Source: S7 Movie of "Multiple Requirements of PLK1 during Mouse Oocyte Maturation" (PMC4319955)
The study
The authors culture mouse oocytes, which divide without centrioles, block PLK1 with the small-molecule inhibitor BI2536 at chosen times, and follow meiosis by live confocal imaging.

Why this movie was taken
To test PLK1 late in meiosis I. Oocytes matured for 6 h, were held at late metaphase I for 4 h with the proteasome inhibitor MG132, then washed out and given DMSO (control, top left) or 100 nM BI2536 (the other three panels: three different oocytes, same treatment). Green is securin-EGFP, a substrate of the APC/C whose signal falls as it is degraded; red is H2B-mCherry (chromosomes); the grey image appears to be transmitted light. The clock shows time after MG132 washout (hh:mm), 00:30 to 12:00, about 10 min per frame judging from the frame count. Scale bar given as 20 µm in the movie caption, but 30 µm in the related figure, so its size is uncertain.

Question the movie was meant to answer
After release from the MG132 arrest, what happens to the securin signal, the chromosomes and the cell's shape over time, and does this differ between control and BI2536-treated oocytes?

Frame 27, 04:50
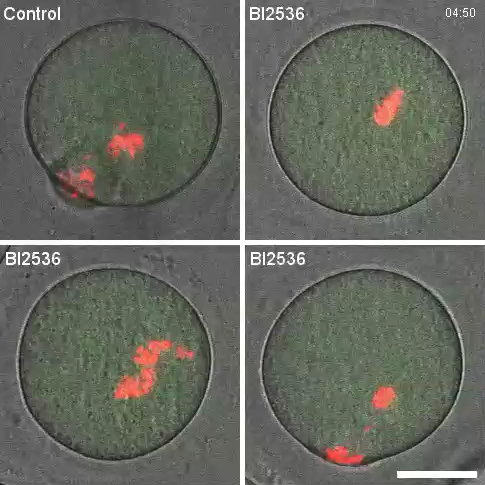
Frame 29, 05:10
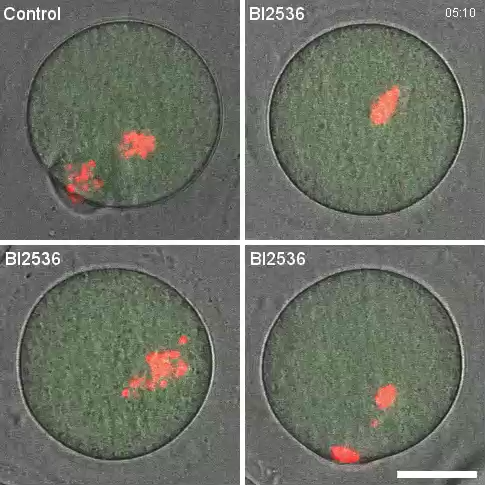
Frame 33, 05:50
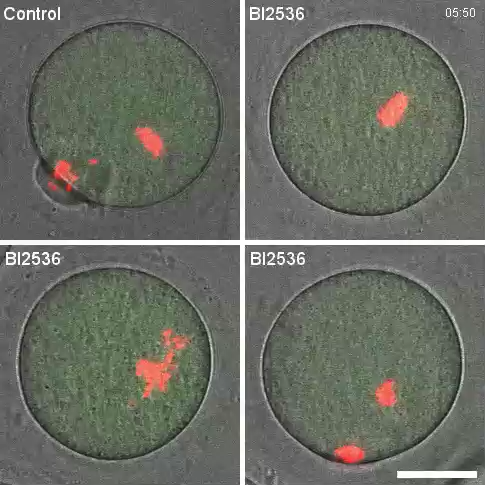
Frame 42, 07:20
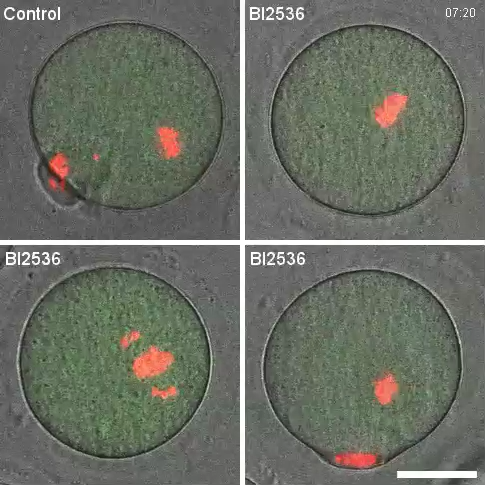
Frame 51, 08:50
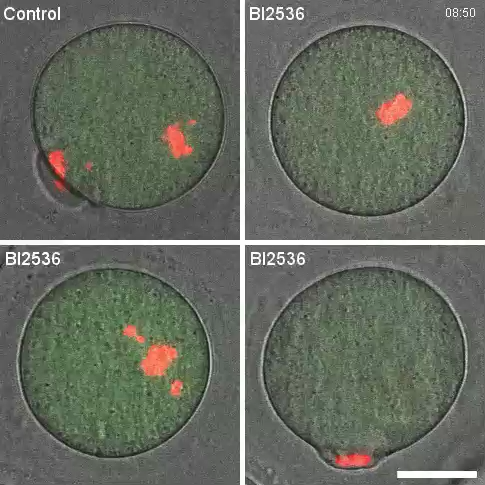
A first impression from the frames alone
The path to nuclei may branch off by 04:10-05:10, about four hours before nuclei appear. Seen: in the control and lower-left cell the chromosomes loosen into rings and clumps at about 04:10-04:50 and securin-EGFP then partly returns. The lower-right cell does neither: both its sets stay compact, no typical meiosis II plate forms, securin stays low, and nuclei swell from about 09:10. Established: low CDK1 at the meiosis I-II transition favours nucleus formation. Inference: this cell may never have entered meiosis II, but paused in a prolonged telophase-like state with condensed chromatin and no obvious nucleus. That differs from entering and then leaving a meiosis II arrest.

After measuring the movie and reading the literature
Nucleus-forming egg may have skipped meiosis II
In the one PLK1-inhibited mouse egg of this movie that ended up with two nuclei, the chromosomes did not visibly loosen after the first division and the securin signal did not clearly return, unlike in two neighbours, so it may never have set up the second-division arrest; this is one egg and the cause is untested.

The decisive tests are missing. No spindle, nuclear envelope, CDK1 or MAPK marker was imaged here, and only one nucleus-forming oocyte is shown. What follows concerns one cell.

After meiosis I an oocyte must re-arm: cyclin B and securin return, chromosomes loosen briefly and a second spindle forms. Did the inhibited oocyte that later makes nuclei take that step? Five of five other oocytes followed through anaphase loosen their chromosomes: the control at 04:10 and lower-left oocyte at 04:30-04:40 here, and three in S5 and S6. The nucleus-forming oocyte, lower right, does not open visibly: its upper set keeps solidity 0.91-0.96 from 04:00 to 08:40. Securin rises from 0.24 to 0.35 in the control and 0.21 to 0.36 in the lower-left oocyte but stays at 0.255 in this one until 09:00, a pattern that holds in five further green measures.

Several results go against a clean branch. The oocyte is not inert at 04:40-05:30: its cortical crescent rounds up, its upper set grows and a stray chromosome joins it, just when siblings change. The crescent's solidity also falls to 0.73-0.80. Green rises slightly after 09:10 in four of the five measures. Compression adds a step at frame 29 in every panel, and the upper set is out of focus by 08:50. The upper-right oocyte, without anaphase, has low securin yet stays condensed, and the paper's pooled securin mean for inhibited oocytes with anaphase hardly rebounds. Securin is therefore not established as a predictor of fate.

Nuclei swell from 09:00-09:10, some six hours after anaphase. Mastl-null oocytes decondense rapidly; fertilized eggs, where MPF falls before MAPK and pronuclei follow hours later, offer a parallel for the delay. Both kinases are unmeasured here.

The source reports nuclei in 13% of oocytes and shows this cell, but places decondensation 'at metaphase II', skips 3:20-6:10 and pools the securin curves. Its cyclin B 'rescue' is about 0/12 against 5/40, p=0.58 (counts inferred). The nearest paper, on nicotinamide, already separates failure to establish from failure to maintain metaphase II. Simple Emi2 loss is not the obvious mechanism, since BI2536 protects an Emi2 fragment.

I commit to failure to establish meiosis II at about 50%, abortive entry 30%, entry then exit 12%, imaging artefact 8%. What is new is modest: the early divergence and long condensed interval in one live oocyte, a new case of a known kind.

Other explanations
1. Abortive or partial meiosis II entry (about 30%): enough CDK1 to rearrange chromosomes at 04:40-05:30, never a stable plate. For: crescent to compact body, area +27%, stray chromosome joining the upper set. Against: no separate chromosomes, no securin rise in that period.
2. Entry into metaphase II followed by exit (about 12%), as the paper's words 'at metaphase II' imply. For: a small end-on or compact plate could look like this, and the authors saw more cells. Against: no loosening, no second anaphase; the c-Mos-type failure lasts only 2-4 h.
3. Focus, projection, overlay or compression (about 8%). For: green step in all panels, upper set lost at 08:50. Against: flat LR v rising control and LL holds in five green measures to 09:00.
Prediction rule: low securin alone does not mark nuclei, because UR is low, falling and condensed; restricted to oocytes with anaphase it rests on three oocytes, and Fig 7D speaks against a strong rule.
Simple Emi2 loss is not the obvious route: BI2536 is reported to prevent degradation of an Emi2 fragment.

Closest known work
PMC4418673 (nicotinamide, mouse oocytes; opened) is nearest: it asks 'failed to establish' v 'failed to maintain' metaphase II and favours failure to establish, with nuclei and lower cyclin B1. Differs: another drug, polar bodies present, fixed cells. PMC4319955 (source; opened): same oocyte and low-CDK1 idea, but says 'at metaphase II' and does not separate this class. PMC4662447 (Mastl summary; opened): CDK1 fails to rise after meiosis I, nuclei form, but rapidly. PMC4058113 (MAPK at fertilization; opened): MPF falls before MAPK, pronuclei hours later; a parallel only. PMC4602232 (PLK1-Emi2; opened in passages): PLK1 inhibition blocks Emi2-fragment degradation, against simple Emi2 loss. PMC5575893 (pig PLK1 inhibition; opened in passages): segregation defects, no nuclei in the passages read. Primary Emi2 papers were not found by search. Left as new: in one live PLK1-inhibited oocyte, the divergence about 4 h before nuclei and a roughly 6 h condensed interval.

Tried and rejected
Frame-accurate timing of securin recovery: rejected, compression step at frame 29 and paired updates. Low securin as sufficient predictor: rejected by UR, and weakened after anaphase by Fig 7D. 'Securin never returns' in LR: withdrawn, since four of five measures rise after 09:10. Solidity as the sole separator: rejected, because LR's lower crescent also drops to 0.73-0.80 at 04:20-04:40; shape, not the number, distinguishes it. Upper-set shrinkage at 07:30-08:50 as condensation: rejected, focus loss. Whole-panel chromosome area: masses merge. Search for another nucleus-forming oocyte: none in S5, S6 or the S7 Fig stills.

